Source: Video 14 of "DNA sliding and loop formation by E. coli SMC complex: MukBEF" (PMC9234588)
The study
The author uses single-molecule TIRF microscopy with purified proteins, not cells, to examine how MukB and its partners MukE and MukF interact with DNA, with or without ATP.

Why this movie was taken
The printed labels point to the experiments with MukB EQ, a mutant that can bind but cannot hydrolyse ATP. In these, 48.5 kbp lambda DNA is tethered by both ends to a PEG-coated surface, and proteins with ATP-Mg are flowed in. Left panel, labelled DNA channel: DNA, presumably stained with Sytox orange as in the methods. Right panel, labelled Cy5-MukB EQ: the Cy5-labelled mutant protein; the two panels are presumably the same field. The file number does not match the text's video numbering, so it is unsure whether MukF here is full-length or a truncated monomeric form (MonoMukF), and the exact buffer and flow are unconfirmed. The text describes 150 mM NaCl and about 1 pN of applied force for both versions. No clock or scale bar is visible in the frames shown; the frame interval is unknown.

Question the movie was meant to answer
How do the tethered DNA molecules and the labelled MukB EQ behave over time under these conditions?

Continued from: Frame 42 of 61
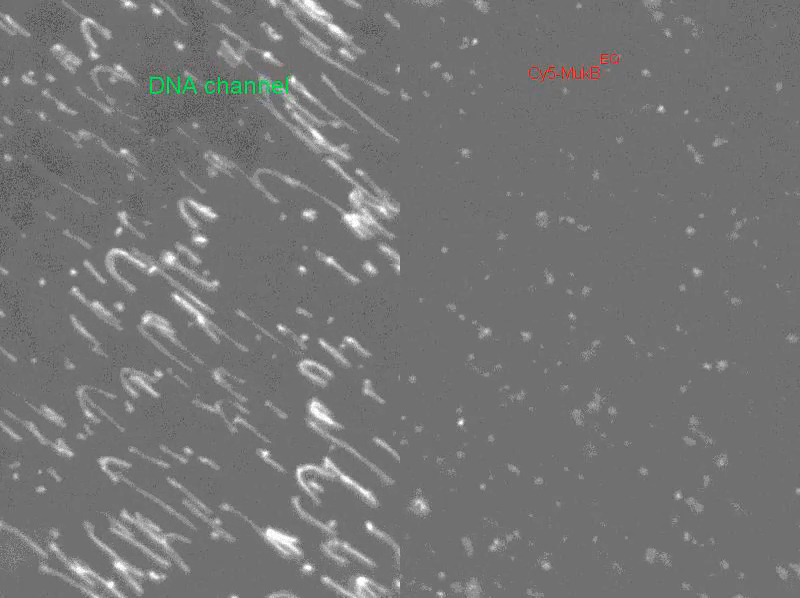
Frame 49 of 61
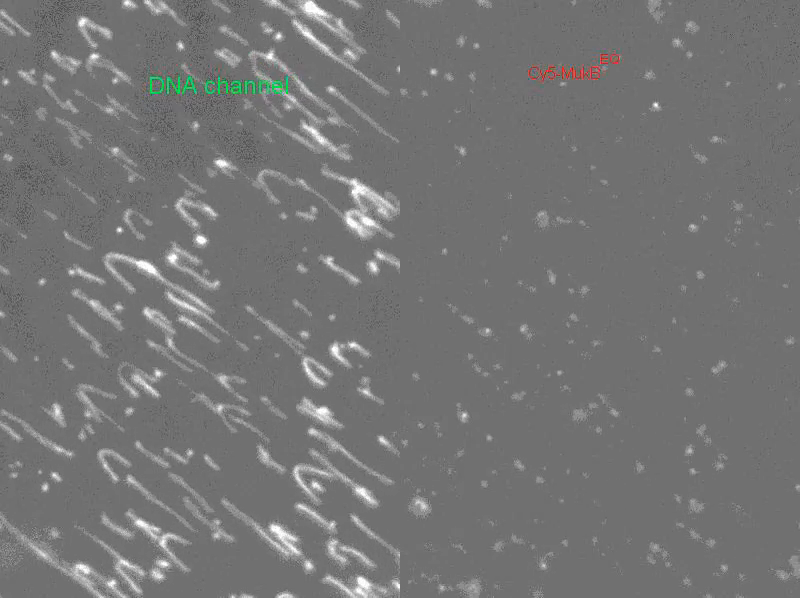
The DNA continues to trade slack and undo its contacts, so ATP-held MukB EQ still shows no progressive compaction. On the right, the dense mass bursts into crossed arms, spreads, then tightens around a bright core and loosens again, while the arch beneath leaves its straight neighbour, meets it briefly and parts. Near the bottom, the bright clump repeatedly opens into a hairpin and closes. The crowded bundle stays split into strands with gaps, further weakening it as a bridging candidate.

One feature lasts longer: left of centre, a dense segment forms on one limb of the arch and remains over the last several frames, as it has for similar spells before. It could be a small fold or a held contact, but the limb lies against a neighbouring strand, so overlap would also brighten it. A faint Cy5-MukB EQ spot at that place strengthens as the segment forms. Protein brought in by the overlapping strand would do this, as would a complex holding the contact.

The dots on extended strands stay at about the same points along them, so no steady sliding shows. Cy5 is down to about two-thirds of its starting level with the DNA stain unchanged, probably by bleaching.

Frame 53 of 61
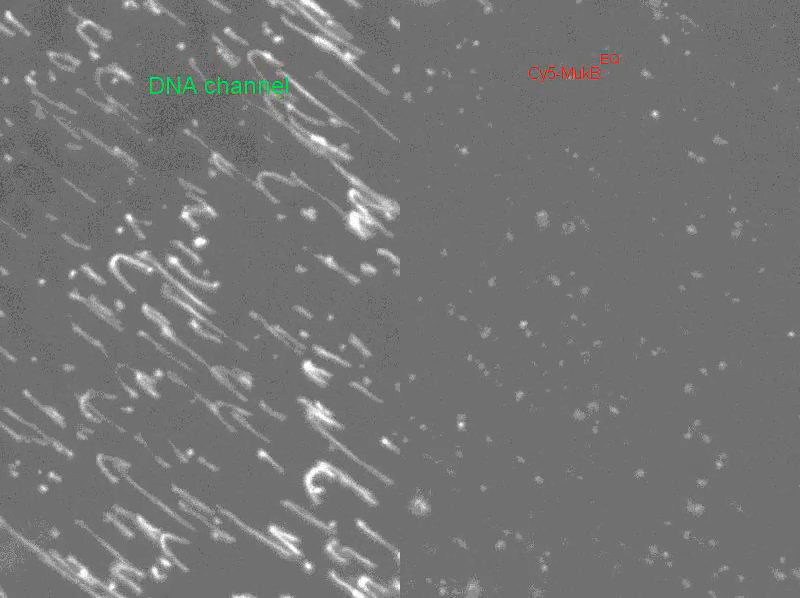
The recent long-lasting fold has now come undone, weakening another candidate for a contact held by ATP-bound MukB EQ. Left of centre, the dense segment on the arch shrinks, and the limb then stands clear of its neighbouring strand with only a small bright point left, as expected of overlap or a loose fold. The Cy5-MukB EQ signal at that place drops with it, so protein and DNA leave together, which fits a spot carried on a strand that moved away; a bridge that let go is not excluded.

On the right, the arch and its straight neighbour draw together over the last few frames into one thick, bright hook with a curled end. The curl reaches the compact, Cy5-bearing DNA point that has sat inside this arch, and another Cy5 spot lies at the join. It could be a new bridge, but this pair has met and parted repeatedly. Above it, the open loop narrows to a hairpin and then a short block, while the dense mass splays and contracts again. The lower-left hook rejoins its strand.

The largest Cy5 cluster stays put off the DNA, while the spots on the hairpin beside it brighten briefly and ease as it refolds.

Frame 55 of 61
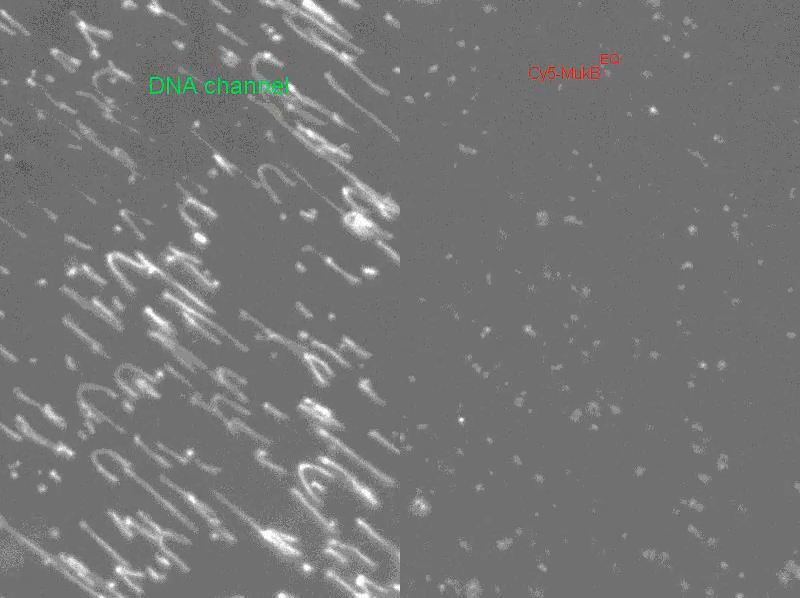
The newest candidate for a bridge held by ATP-bound MukB EQ has released. On the right, the thick hook still touches its straight neighbour one frame on, then separates into a thinner arch and a distinct strand. The bright point inside its curl is the compact, Cy5-bearing DNA point that was there before the hook formed, and it is left behind unchanged. The arch's near limb now lies against the strand below. Such partner switching is expected of crossing slack molecules, though a weak bridge that let go would look similar. The short block above opens into a U as the dense mass beneath it draws in, so neighbouring DNA is not condensing together.

Left of centre, the arch limb that had stood clear meets its neighbouring strand again, showing that this contact too is reversible. At lower left, the hook rounds up but stays joined to its strand, with its Cy5-MukB EQ spot still at the foot.

The DNA signal rises by about a sixth across the whole field in the last frame, so brighter strands there do not mean tighter DNA. The Cy5 signal shows no such jump.

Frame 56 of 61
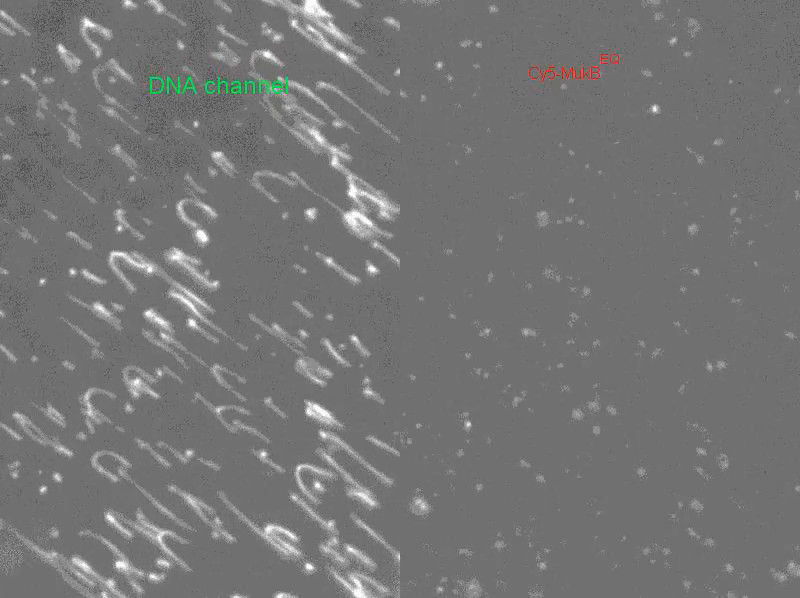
The DNA is still releasing contacts as readily as it makes them, so ATP-held MukB EQ shows no sign of locking it. On the right, the arch's near limb comes away from the strand below within one frame, making that a brief partner switch, as expected of crossing slack molecules, though a short-lived bridge could also let go this fast. The U above closes into a rounded block while the dense mass stays compact, and near the bottom a bright clump opens into a loop with separate limbs, with Cy5-MukB EQ still on it. Folding and unfolding therefore occur side by side, which fits thermal motion and flow acting on each molecule separately better than a shared drift toward compaction.

At lower left, the hook and long strand barely touch, so whether they are one molecule remains open.

The dense mass holds as much DNA as ever but now shows only a small part of its early Cy5 signal. If the label has bleached, its protein may still be there unseen; if the protein has left, the mass does not need it to stay together.

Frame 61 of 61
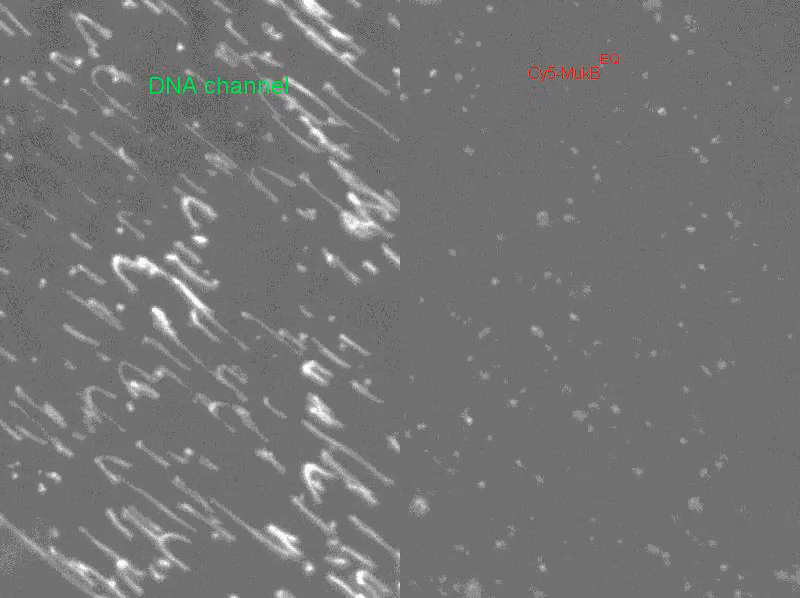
The DNA is still flexible as the movie ends, so MukB EQ has bound it without visible progressive compaction. On the right, the arch joins its straight neighbour again for a few frames, then narrows into a separate hook that again reaches the compact, Cy5-bearing point inside it. The block above opens into a loop, tightens and reopens as a U, while the dense mass draws around a bright core and finally loosens. Flow and thermal motion acting on slack tethered DNA explain these reversals without stable bridges, though weak, brief ones remain possible.

Left of centre, an arch and a diffuse group of strands line up into one thick, bright strand in the last frame, and a Cy5-MukB EQ spot near its far end brightens. This could be overlap or a new contact, and its persistence cannot be tested.

Cy5 has fallen to a little over half its starting level, with DNA-bound spots and surface clusters dimming alike, so bleaching is likely. The surviving spots still lie mostly on DNA, as separate points rather than continuous tracks. DNA covers about the same share of the field as at the start, so the movie argues against lasting large-scale condensation even with protein bound.

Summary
MukBEF is E. coli's SMC complex: ATP binding engages MukB's heads, and hydrolysis releases them. MukB EQ binds ATP but hydrolyses it poorly, so this assay tests what the ATP-bound state does to tethered DNA. Times are frame numbers only, as the interval is unknown.

At frame 1, Cy5-MukB EQ is already on the DNA. Once the constant offset between the panels is allowed for, about 87% of its spots over the movie fall on DNA, against about 22% by chance, and they move with it from frame to frame. The DNA is extended, arched or clumped, and keeps exchanging slack, probably under flow and thermal motion. On the right, an arch repeatedly joins and leaves its straight neighbour, including a thick hook at frame 53 that has released by frame 55. A crowded bundle near the bottom, formed by frame 36, has separated by frame 42. A dense segment left of centre, present at frame 49, is largely undone by frame 53. From about frame 20 the Cy5 signal fades, to 55% at frame 61.

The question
MukB EQ binds the DNA as discrete spots on strands, arches and compact points (frames 1, 25 and 61), with a few large clusters off it. On the strands that could be followed, dots keep their places, with no steady sliding. Most folds and contacts reverse even where protein is bound, and DNA covers 21-22% of the field throughout, so there is no progressive compaction. In cells, the EQ mutant also associates with the chromosome (PMC4738335).

The movie does not settle whether MukB EQ briefly bridges DNA, or whether compact DNA present at frame 1 formed before recording began. Without a protein-free control or a known MukF form, neither binding strength nor the lack of compaction can be assigned to the EQ mutation.

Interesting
1. Some compact DNA points carry Cy5 in every frame, as inside the arch on the right, while DNA around them moves. MukB EQ may hold these small clusters (moderately sure they persist, unsure of the cause). Imaging before protein arrives, then washing with high salt, would test this.

2. A compact DNA spot beneath the hairpin left of centre persists just as well with very little Cy5. It could be a collapsed singly tethered molecule, a fragment, or DNA condensed by unlabelled or bleached protein (low confidence). The dense mass on the right also keeps its DNA while losing most of its Cy5. Adding fresh labelled protein would show whether sites are empty or bleached.

3. Cy5 on DNA and on surface clusters fades to about 60%, while the DNA stain is steady. Bleaching is likely (moderately sure), as unbinding alone should spare the surface clusters. Varying laser exposure would test it.

